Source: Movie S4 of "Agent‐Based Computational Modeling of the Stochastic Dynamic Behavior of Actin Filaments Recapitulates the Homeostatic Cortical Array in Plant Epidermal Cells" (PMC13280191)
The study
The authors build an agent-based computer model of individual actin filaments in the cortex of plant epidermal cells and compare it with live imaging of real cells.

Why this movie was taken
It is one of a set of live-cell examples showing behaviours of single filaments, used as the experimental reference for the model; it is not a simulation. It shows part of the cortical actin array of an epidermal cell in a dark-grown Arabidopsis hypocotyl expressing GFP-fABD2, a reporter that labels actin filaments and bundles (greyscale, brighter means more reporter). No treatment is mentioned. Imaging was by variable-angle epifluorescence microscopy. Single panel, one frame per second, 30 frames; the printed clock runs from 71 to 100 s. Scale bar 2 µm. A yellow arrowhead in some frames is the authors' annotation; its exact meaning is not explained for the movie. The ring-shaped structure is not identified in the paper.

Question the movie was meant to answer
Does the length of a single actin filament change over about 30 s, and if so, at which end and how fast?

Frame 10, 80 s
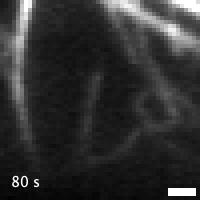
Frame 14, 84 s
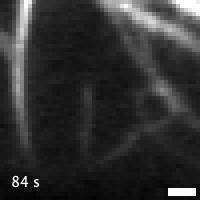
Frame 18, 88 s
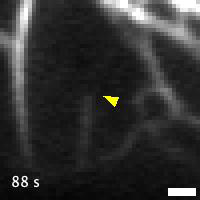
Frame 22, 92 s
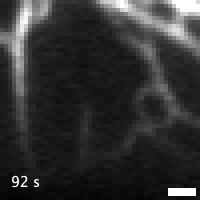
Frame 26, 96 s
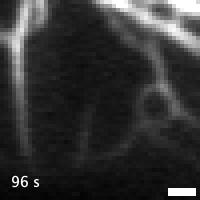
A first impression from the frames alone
End loss speeds up about threefold near 80-82 s, around the time the filament straightens and soon after the fragment disappears. Seen: the end, and the arrowheads following it, retreat at about 0.06-0.07 µm/s before about 82 s and about 0.18-0.19 µm/s afterwards. The gently bent filament becomes straighter and its tip swings sideways at 81-83 s; the fragment beyond it was last seen at 78 s. Established: the pointed end of pure actin loses subunits far more slowly, so regulators would be needed for either phase. Inference: a switch in end state could explain the change, such as loss of a cap or tether, or arrival of ADF with a cofactor such as CAP1. Release of a mechanical constraint could both straighten the filament and expose its end. With one filament, the timing may be coincidence.

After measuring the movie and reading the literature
Actin filament tip retreats slowly, then faster
In one filament of a living plant cell the visible tip retreated at about 0.065 µm/s and then at about 0.18 µm/s from roughly 81 s, but the filament's total fluorescence fell at the same rate throughout, so the movie does not show that actin itself was lost faster.

What was tested, and what failed. The claim needs three things: a change in tip speed, a matching change in the amount of filament lost, and a link with straightening. The first holds in 1 of 1 filament. The second came out against: summed fluorescence falls at -76±8 units/s before 81 s and -78±7 after 82 s, with no kink. The third is weak: the outer filament does swing once, at 82-83 s (the only step of 3 px or more in 15), but its curvature changes sign rather than vanishing.

Plant actin filaments mostly vanish by being cut. This movie is the authors' example of the rarer alternative, shortening from one end, which they assign as the pointed end, at about 0.2 µm/s.

The two tip speeds are measured twice. The authors' arrowheads move at 0.059±0.011 and then 0.186±0.007 µm/s. A fit to the filament, with arrowheads masked, gives 0.066 then 0.183 µm/s, changing at 80.5 s (77.5-83.5 s). None of 31 constant-rate simulations matched the contrast. The change survives if only 71-87 s is used, before signal spreads below the base and makes sliding possible. Gradual acceleration or two sudden losses with a near-stop at 83-86 s fit almost as well.

I earlier proposed that an outer layer had been lost by 81-82 s. A direct test does not support it: the outer-to-base brightness ratio returns to 1.38±0.06 at 83-85 s, and its trend is not significant. What remains is that tip position and total signal disagree. Thinning of the outer part, cutting near the tip, a chemical switch at the end, tilt or release are all untested, and no regulator is imaged. The fragment fades gradually from 71 s, so its last visible frame is not a clear event.

The paper reports the fast phase only. Its one figure of this experiment, Figure 1D, begins at 81 s, and its model uses one constant, force-independent rate. I also viewed Figure 2; the remaining figures are simulations and were not opened. The nearest paper opened, PMC4375888, already shows inactive pointed ends and rates altered by bound proteins in vitro. What is left as new is a two-rate tip retreat in one filament in a living plant cell, with unknown cause. None of the 5 other movies opened offers a second case.

The useful next step is to measure tip position and summed signal together in many shrinking filaments from the original recordings. The practical caution is that one rate read from tip position may depend on which seconds are chosen.

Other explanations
1. Repeated breaks near the tip, about 25%. FOR: drops at 81-83 and 86-89 s with a near-stop between; lowest chi2. AGAINST: BIC prefers the kink; no detached piece seen then.
2. Chemical switch at the end (loss of a block, or ADF with CAP), about 20%. FOR: pointed ends can be inactive and rates vary with bound proteins in vitro; cofilin with Srv2/CAP reaches 44 subunits/s, against about 24 then 65-68 here (my arithmetic, 2.7 nm per subunit, one filament assumed). AGAINST: no regulator imaged; constant total signal loss; polarity is the authors' assignment.
3. Tilt, focus or partial downward sliding, about 12%. FOR: faint signal appears below the base (rows 160-170) at 88-89 s, 11.5 and 12.0, with weaker values to 96 s, against roughly 0±3 in most earlier frames. AGAINST: this starts after the change, which survives using 71-87 s only; width steady; simulations with real fading fail to reproduce it.
4. Mechanical release exposing the end, about 8%. FOR: timing, 1 event. AGAINST: no clear straightening; swing may be consequence or flow, as the left bundle also moved at about 80 s; constant total signal loss.

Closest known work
NEAREST: PMC4375888 (passages opened): in vitro, pointed ends have an inactive state, and side-binding proteins alter pointed-end rates. Same: an end need not have one rate. Different: purified actin, slower rates. Left as new: only a two-rate tip retreat in 1 filament in a living plant cell, with unknown cause.
PMC6876575 (passages opened): CAP and cofilin at pointed ends; Methods discard filaments with possible pauses or severing. Same: interrupted shrinkage recognised; different: in vitro.
PMC6876572 (passages opened): cofilin plus Srv2/CAP 43.9 subunits/s v 0.14 for controls. Comparable speed; in vitro.
PMC5505869 (passages opened): ADF alone up to 3.72 subunits/s, with severing between runs; in vitro and slower.
PMC10949937 (passages opened): fascin-linked pairs fragment about nine times more slowly with cofilin; concerns severing, not end loss, and no pair is shown here.
PMC3181223 (search opening only): local nucleotide state read from single-filament depolymerization; not opened.

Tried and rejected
Constant tip speed: rejected. Fading as the cause of the tip kink: not supported (0 of 31 simulations). Stage drift: rejected. General bleaching: unlikely, left bundle did not dim. My earlier explanation, an outer layer lost by 81-82 s: came out against in a check and is withdrawn. A matching kink in total signal: looked for and absent. Sliding: not excluded; base signal extends downwards from 88 s, though too late to cause the kink. First free-fit simulation was unstable: constant-rate runs gave contrasts of 1.1 to 11.8 against 54.8 in the real data, but other runs had large outliers. Tip fits after 96 s unusable. Not possible here: a second filament, raw camera data, any ADF or CAP image.

